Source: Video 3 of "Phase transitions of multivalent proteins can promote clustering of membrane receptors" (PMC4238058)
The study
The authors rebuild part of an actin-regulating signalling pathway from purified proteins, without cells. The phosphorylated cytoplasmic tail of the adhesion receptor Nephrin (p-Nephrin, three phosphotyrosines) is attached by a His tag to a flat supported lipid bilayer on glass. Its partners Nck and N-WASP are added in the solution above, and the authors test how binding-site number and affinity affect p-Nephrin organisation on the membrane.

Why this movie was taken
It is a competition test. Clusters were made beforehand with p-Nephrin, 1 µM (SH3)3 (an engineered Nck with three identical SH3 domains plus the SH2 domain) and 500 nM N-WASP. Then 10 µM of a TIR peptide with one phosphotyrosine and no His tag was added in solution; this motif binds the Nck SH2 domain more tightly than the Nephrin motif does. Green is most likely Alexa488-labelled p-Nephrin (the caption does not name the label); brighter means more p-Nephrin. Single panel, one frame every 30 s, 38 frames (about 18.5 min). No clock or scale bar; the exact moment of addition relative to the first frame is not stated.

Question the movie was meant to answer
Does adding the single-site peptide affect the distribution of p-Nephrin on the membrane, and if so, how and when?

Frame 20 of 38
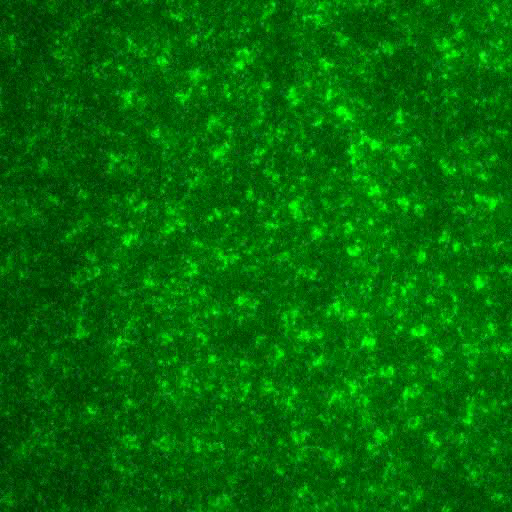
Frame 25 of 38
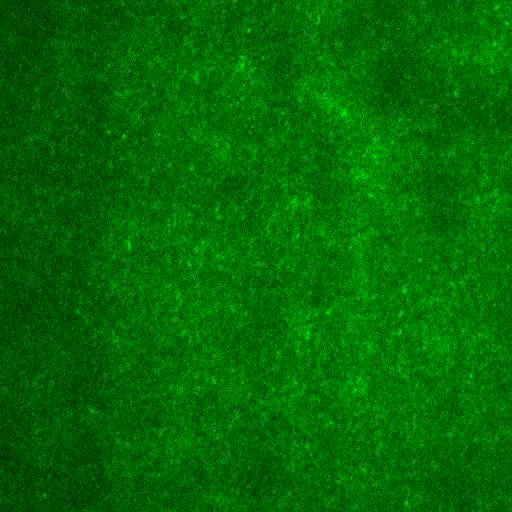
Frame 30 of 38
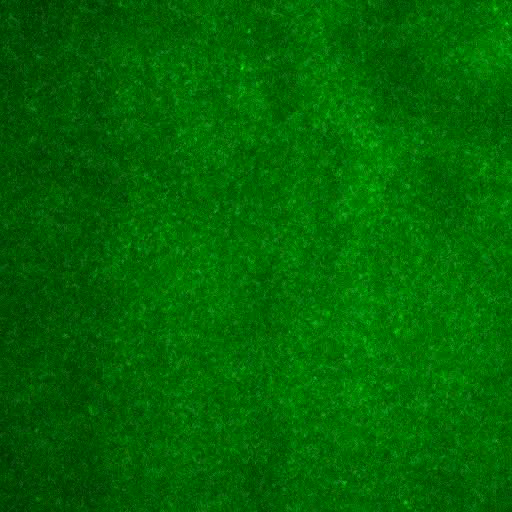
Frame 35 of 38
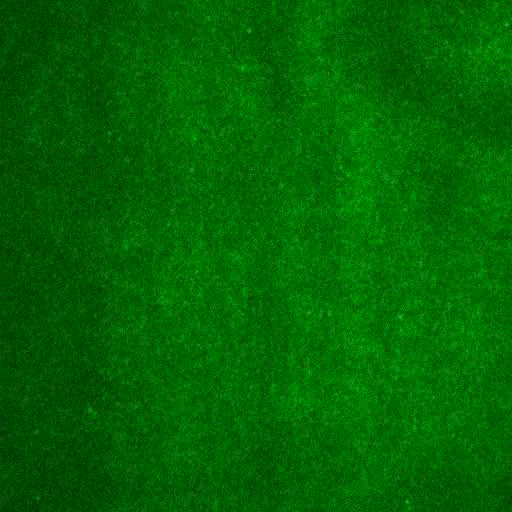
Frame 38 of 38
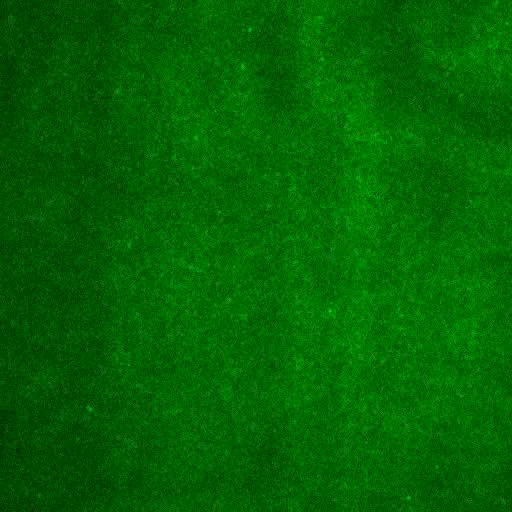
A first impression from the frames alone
Some immobile specks stay on former cluster sites long after the dense phase has gone. Seen: a few specks flicker but keep their places through late frames, and most sit where clusters had been. Inference: they may be peptide-resistant remnants, aggregated protein, or bilayer defects that had nucleated or pinned clusters. This matters because residual seeds would give the membrane a memory of its earlier organisation.

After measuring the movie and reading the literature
Faint protein specks outlast the dissolved clusters
In one movie, after a competing peptide dissolves patches of receptor protein on an artificial membrane, faint fixed spots remain for about seven minutes, mostly inside the outlines of the lost patches, and on average they fade.

The competitor peptide melts the p-Nephrin clusters, and the paper describes them as disappearing. In this one movie some fixed specks remain. What they are cannot be settled here: there is no FRAP on them, no lipid or partner channel, no peptide washout, and no view of this bilayer before clusters formed.

Averaging frames 25-38 reveals 83 bright peaks against 2 dark ones, and the pattern reproduces between even and odd frames. They are wider than single pixels, no blocks repeat between frames, and focus does not drift.

The proposed refutation, overlap no better than chance, fails. After correcting drift, 63 of 82 specks lie on frame 1 clusters and 61 of 82 on frame 13 clusters, when 25% and 22% are expected from locally displaced positions; 20 of the 21 brightest do in each. Yet 21 of 82 lie off frame 13 clusters, and only 60 of 607 clusters carry one. The second refutation, specks without clusters, has a weak test: the cluster-free first frame of Video 1, another bilayer, has 1 peak above 15% contrast against 15 here.

On average specks fade. Picked on even frames and read on odd ones, contrast falls to 0.71 (0.61-0.81), with 39 of 49 lower late, but only 13 of 49 fall clearly on their own. Release and bleaching in place both fit. A fainter ghost of the whole cluster pattern fades as well and is detectable outside the specks.

Two tests of pinning came out against it or were not specific. Speck-bearing clusters moved no less than others. Speck pixels had been covered more steadily than matched pixels, but so had other late-dissolving peaks: 53 of 61 specks and 269 of 317 transient peaks were always covered, p 0.84. I withdraw the earlier idea that specks mark uniquely persistent parts.

The best reading remains slowly exchanging p-Nephrin at hindered spots, at about even odds, with defects or aggregates as the main rival. The paper's FRAP offers a slow fraction of 24% with a 526 s time constant, though for Nck clusters without peptide. The peptide is listed as rhodamine labelled, so bleed-through is unlikely but not excluded.

Figure 6B plots a small non-zero residual without positions. Immobile or confined condensates are known for LAT, and aggregates and holes are known nuisances. What is left as new is the positional overlap, in one movie. Seeding of new clusters is speculation.

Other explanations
1. Pre-existing bilayer defects or adsorbed aggregates, with clusters pinned or nucleated on them (about 30%). For: fixed position; 36 of 49 specks do not individually fall by 2 SD; overlap already in frame 1 (63 of 82); holes and aggregated His-protein are known problems (PMC9361016). Against: Video 1 frame 1 has few specks, but it is one frame of another bilayer; average fading; no smaller cluster movement. Video 1 frame 1 texture predicts frame 3 very weakly (r 0.047 vs shifted maxima 0.012-0.03); the 0.31 match to frame 2 at zero shift can be fixed illumination. Not decided.
2. Selective photobleaching explains the fading: trapped protein bleaches in place while the fluid field is replenished. The 6% field loss does not exclude it. This rivals slow release, not the remnants themselves.
3. Small equilibrium clusters from incomplete competition (about 10%); these would need pinning to keep their places.
4. Imaging or coding artefact (under 5%): against are width, no repeated blocks, split halves and no defocus; the speck map matches frame 1 best at the (2, 3) px sample drift.
5. Rhodamine bleed-through: Table 1 of the paper lists the TIR peptide as rhodamine labelled. Low, about 5%, but no channel was available to exclude it.

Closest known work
Nearest: PMC4238058 (source, passages and figures opened): same movie, cooperative dissolution, non-zero residual in 6B and a slow p-Nephrin fraction. Left as new: positions of the residual and their overlap with old clusters.
PMC6624021 (opened, passages): LAT condensates on bilayers mostly immobile or confined; same restricted motion, no remnants after dissolution in the passages read.
PMC9361016 (opened, passages): nephrin protocol; holes, immobile bilayers and aggregated His-protein; no residue after dissolution in the passages read.
PMC13597086 (opened, passages): LAT condensation model; passages returned concern delay times, not remnants.
PMC10755736 (opened, no match for search words): Nck condensates and Tir; only its abstract opening is relevant.
PMC11648614 (not opened, abstract opening): N-WASP condensation on bilayers; possible, untested relevance.

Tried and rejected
Hot pixels, repeated codec blocks, chance overlap and defocus: rejected. Earlier claim that specks mark the most persistent parts of clusters: withdrawn, not specific against transient peaks (53 of 61 vs 269 of 317, p 0.84). Earlier claim that most specks fade individually: narrowed to an average effect, 13 of 49 individually clear. Reduced cluster movement: not found. Specks at cluster centres: no, edge distance 2.34 vs 2.32 px. Split into stable and fading specks used noisy ratios (47 of 82 at or below 0.75, 66 of 82 below 1), so it is not a true two-class split. A check failed on an unsupported option and was rerun as a check. Video 2 was viewed only; it has no dissolution.

